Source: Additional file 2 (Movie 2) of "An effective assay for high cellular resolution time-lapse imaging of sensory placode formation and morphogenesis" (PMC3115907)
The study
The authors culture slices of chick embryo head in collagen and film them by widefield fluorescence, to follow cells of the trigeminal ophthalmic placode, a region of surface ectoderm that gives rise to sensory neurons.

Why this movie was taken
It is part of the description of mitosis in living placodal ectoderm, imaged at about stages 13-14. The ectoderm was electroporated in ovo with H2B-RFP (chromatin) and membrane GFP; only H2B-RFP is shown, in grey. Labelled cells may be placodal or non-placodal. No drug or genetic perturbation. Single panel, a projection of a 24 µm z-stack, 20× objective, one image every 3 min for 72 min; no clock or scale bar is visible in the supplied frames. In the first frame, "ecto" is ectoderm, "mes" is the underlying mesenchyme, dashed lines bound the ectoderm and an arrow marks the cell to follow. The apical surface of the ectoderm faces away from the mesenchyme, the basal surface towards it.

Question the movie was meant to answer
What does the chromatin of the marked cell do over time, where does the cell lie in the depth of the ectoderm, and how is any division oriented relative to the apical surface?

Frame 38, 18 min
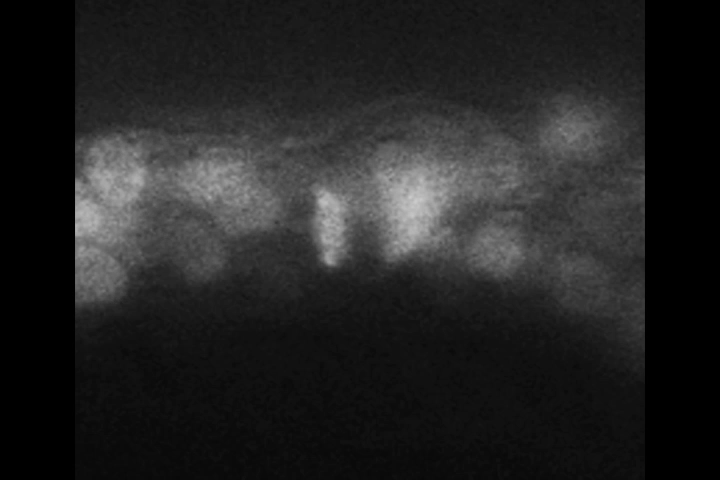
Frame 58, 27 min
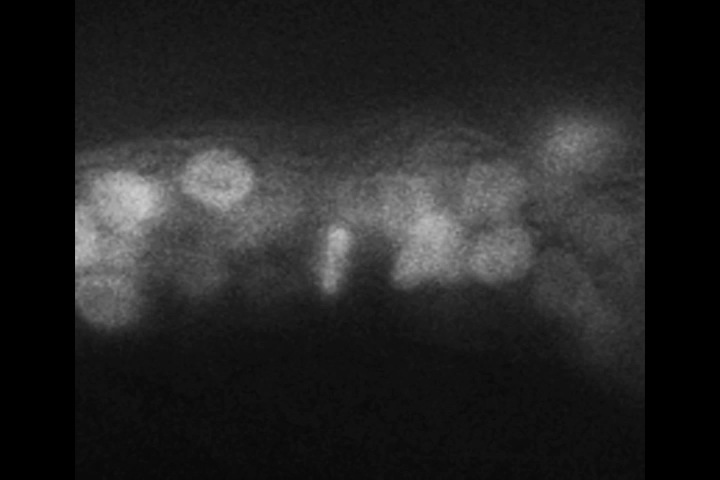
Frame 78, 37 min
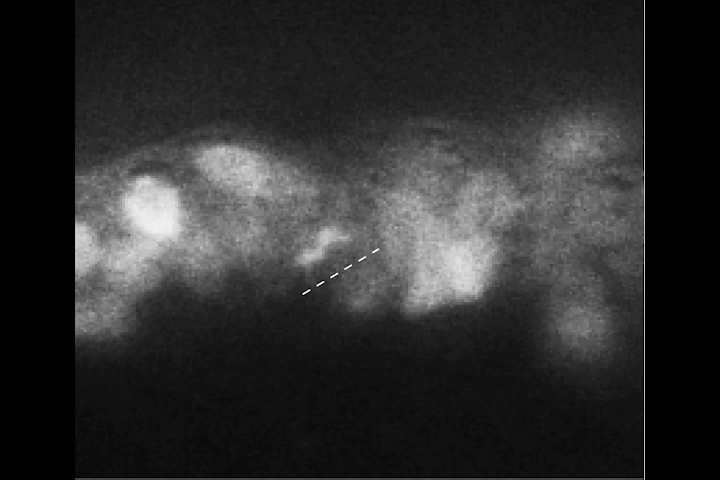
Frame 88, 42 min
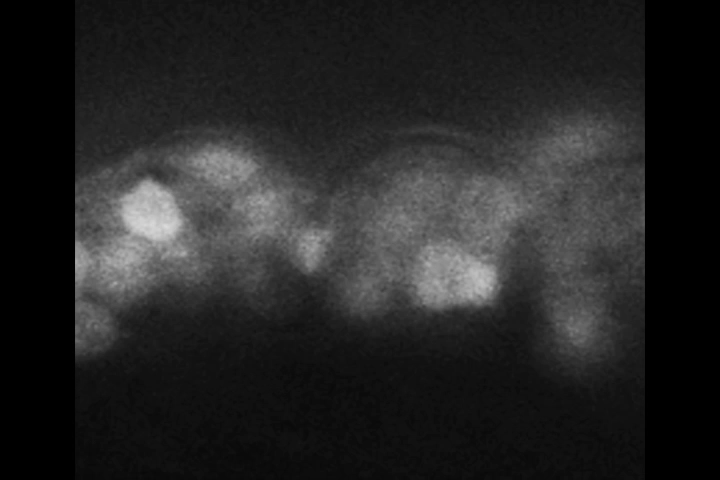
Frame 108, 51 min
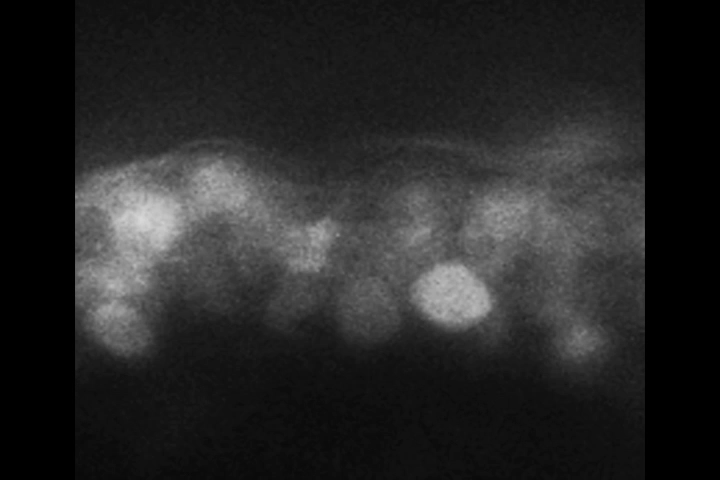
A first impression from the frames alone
The metaphase plate swings repeatedly in the basal half of the layer and appears to divide soon after its last turn. Seen: the H2B-RFP bar is upright, then about 27° from the ectoderm's plane, then past upright, then oblique again, then nearly upright (27 min). It sinks basally and is oblique again at 35 min, and a thinner bar lies apical to that position one image later. Established: spindles can turn in metaphase, and stable orientation often depends on cortical cues linked to junctions. Inference: a plate far from apical junctions may lack a stable cue and keep turning until anaphase, so a parallel plate at 27 min does not predict the final axis. The curved arrow suggests the authors noticed some rotation. The later loss of the parallel axis, together with the basal descent, is the part worth pursuing.

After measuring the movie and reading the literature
A basal dividing cell's chromosomes swing before splitting
In a chick head slice, the lined-up chromosomes of one dividing cell deep in the surface layer swing back and forth several times over about 20 minutes, and the cell then splits along an oblique direction that its earlier upright positions did not predict.

First, what is missing: the claim that a basal position makes plates keep turning needs many basal and apical cells, raw z-slices and cortical labels. None are available, and the evidence to hand is one basal cell.

In that cell the observation holds. The marked cell sits in the basal half of the ectoderm and is in mitosis from the first image. Its chromatin bar measures 93°, then 28°, 111°, about 58° and 79° to the image horizontal, smears for two images, returns as a clean bar at about 25°, and is replaced by an upper bar at about 42°. Neighbouring tissue turns by at most 8° between images while the plate turns by 52-80° in each of the first three intervals, and the method recovers a known 30° turn as 28°. Slice motion is therefore excluded as the main cause.

The timing needs correcting. The movie is a slide show with a long opening hold, and frames 1 and 38 share pixel noise. At 3 min per image, the turning runs from 0 to about 21 min and the split appears at about 24 min. The apparent sinking of 46 px includes 12-25 px of tissue drift.

The division is half clear. When the authors draw their cleavage line (31°), one bright bar lies above it and a dim patch appears below it, absent just before; it enlarges, and the pair centres on the last plate position. I infer, at about 80%, that it is the sister out of focus.

The best reading is ordinary spindle rotation, partly in depth, continuing until near anaphase. In this cell the upright plates did not predict the final oblique plane. The mechanism is untested, and the comparisons are weak: the one apical cell in movie 3 swings less, 87-114° in clear metaphase images, but a deep cell in movie 5 seems, by eye, to keep its late axis. The paper's parallel cleavages are 5 of 9 basal and 6 of 26 apical, which does not reach significance (p = 0.10).

The source paper already reports plate rotation and cites this movie. Figure 2 plots final angles only; Figures 3 and 4 do not bear on it. Wing-disc spindles vary widely and do not predict division until anaphase, Xenopus spindles rotate until anaphase, and mouse basal progenitors divide at nearly random angles. What is left as new is one cell's angle trace and its corrected clock: a new example of a known behaviour.

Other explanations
1. Basal position removes a junctional cue, so plates there keep turning (about 10% as the specific cause). For: the one apical cell in S3 swings less. Against: n = 1 basal and 1 apical; a deep S5 cell appears, by eye, to keep roughly its late plate axis; the paper's parallel cleavages, 5 of 9 basal vs 6 of 26 apical, differ at Fisher p = 0.10, not significant; large metaphase swings occur in other epithelia. The needed tests (z-slices, cortical and junction labels, many cells) cannot be run here.

2. Two condensed objects superposed in the 24 µm projection (about 7%). For: two-lobed shape at 9 min, bright spots at 15-18 min. Against: a single bar at 0, 3, 6, 12 and 21 min. Raw z-slices are not available.

3. Slice motion or rigid tissue rotation (under 3%). Against: neighbours turn at most 8° with a working positive control.

4. Late prometaphase or a light-induced delay (about 15%, compatible with the best explanation). For: condensed plate for at least 21 min, irregular shapes. Against: the paper cites about 30 min for chick mitosis, and an anaphase follows.

5. The lower patch is an unrelated nucleus entering focus (about 20%). For: dim and large early on. Against: appears at anaphase opposite the bar across the authors' line, and grows.

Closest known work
Nearest: PMC3115907 (source, opened) reports plate rotation in this same movie. Left as new: the angle trace, the reversals and the corrected timing of this one cell.

PMC4958339 (opened passages): Drosophila wing disc; spindle angles relative to the tissue plane vary widely in prometaphase and metaphase and do not reliably predict division orientation until anaphase. Same logic; different species and tissue, no basal-mitosis comparison in the passages read.

PMC3332010 (opened passages): Xenopus epithelium; spindles rotate until anaphase, but within the sheet's plane, and tumble out of it when actin and microtubule forces are both disrupted. Here the turning is apicobasal in an untreated cell.

PMC5839792 (opened passages): cites a stereotyped rotation then oscillation before anaphase in 100 Xenopus epithelial cells.

PMC2398773 (opened passages): mouse cortical basal progenitors lack apical-basal polarity and have nearly randomised final cleavage planes. Final angles, not rotation.

PMC151436 (Haydar 2003, spindle rotation in telencephalon): tried, not readable.

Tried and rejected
Against the reading: Fisher test on Figure 2A counts p = 0.10; the deep S5 cell by eye does not show late loss of its axis; S3's apical plate also wobbles. Depth: layer boundaries failed in some columns and values scatter 0.66-0.84, so descent is not claimed beyond drift. The first fit of the authors' line (9°) was contaminated by other pixels and replaced by a restricted fit (31°). Local apical tangent varied from -9 to +3°, so the final angle is about 30-45° with a loose error, close to the paper's 45° class border. Sense of rotation cannot be settled, because turns of 50-85° fall within one 3 min interval. The first draft said S5 gave no usable plate; an enlarged view shows one, judged by eye only. Literature searches gave no plate-dynamics study of basal placodal mitoses in titles or openings; this is a limited search.

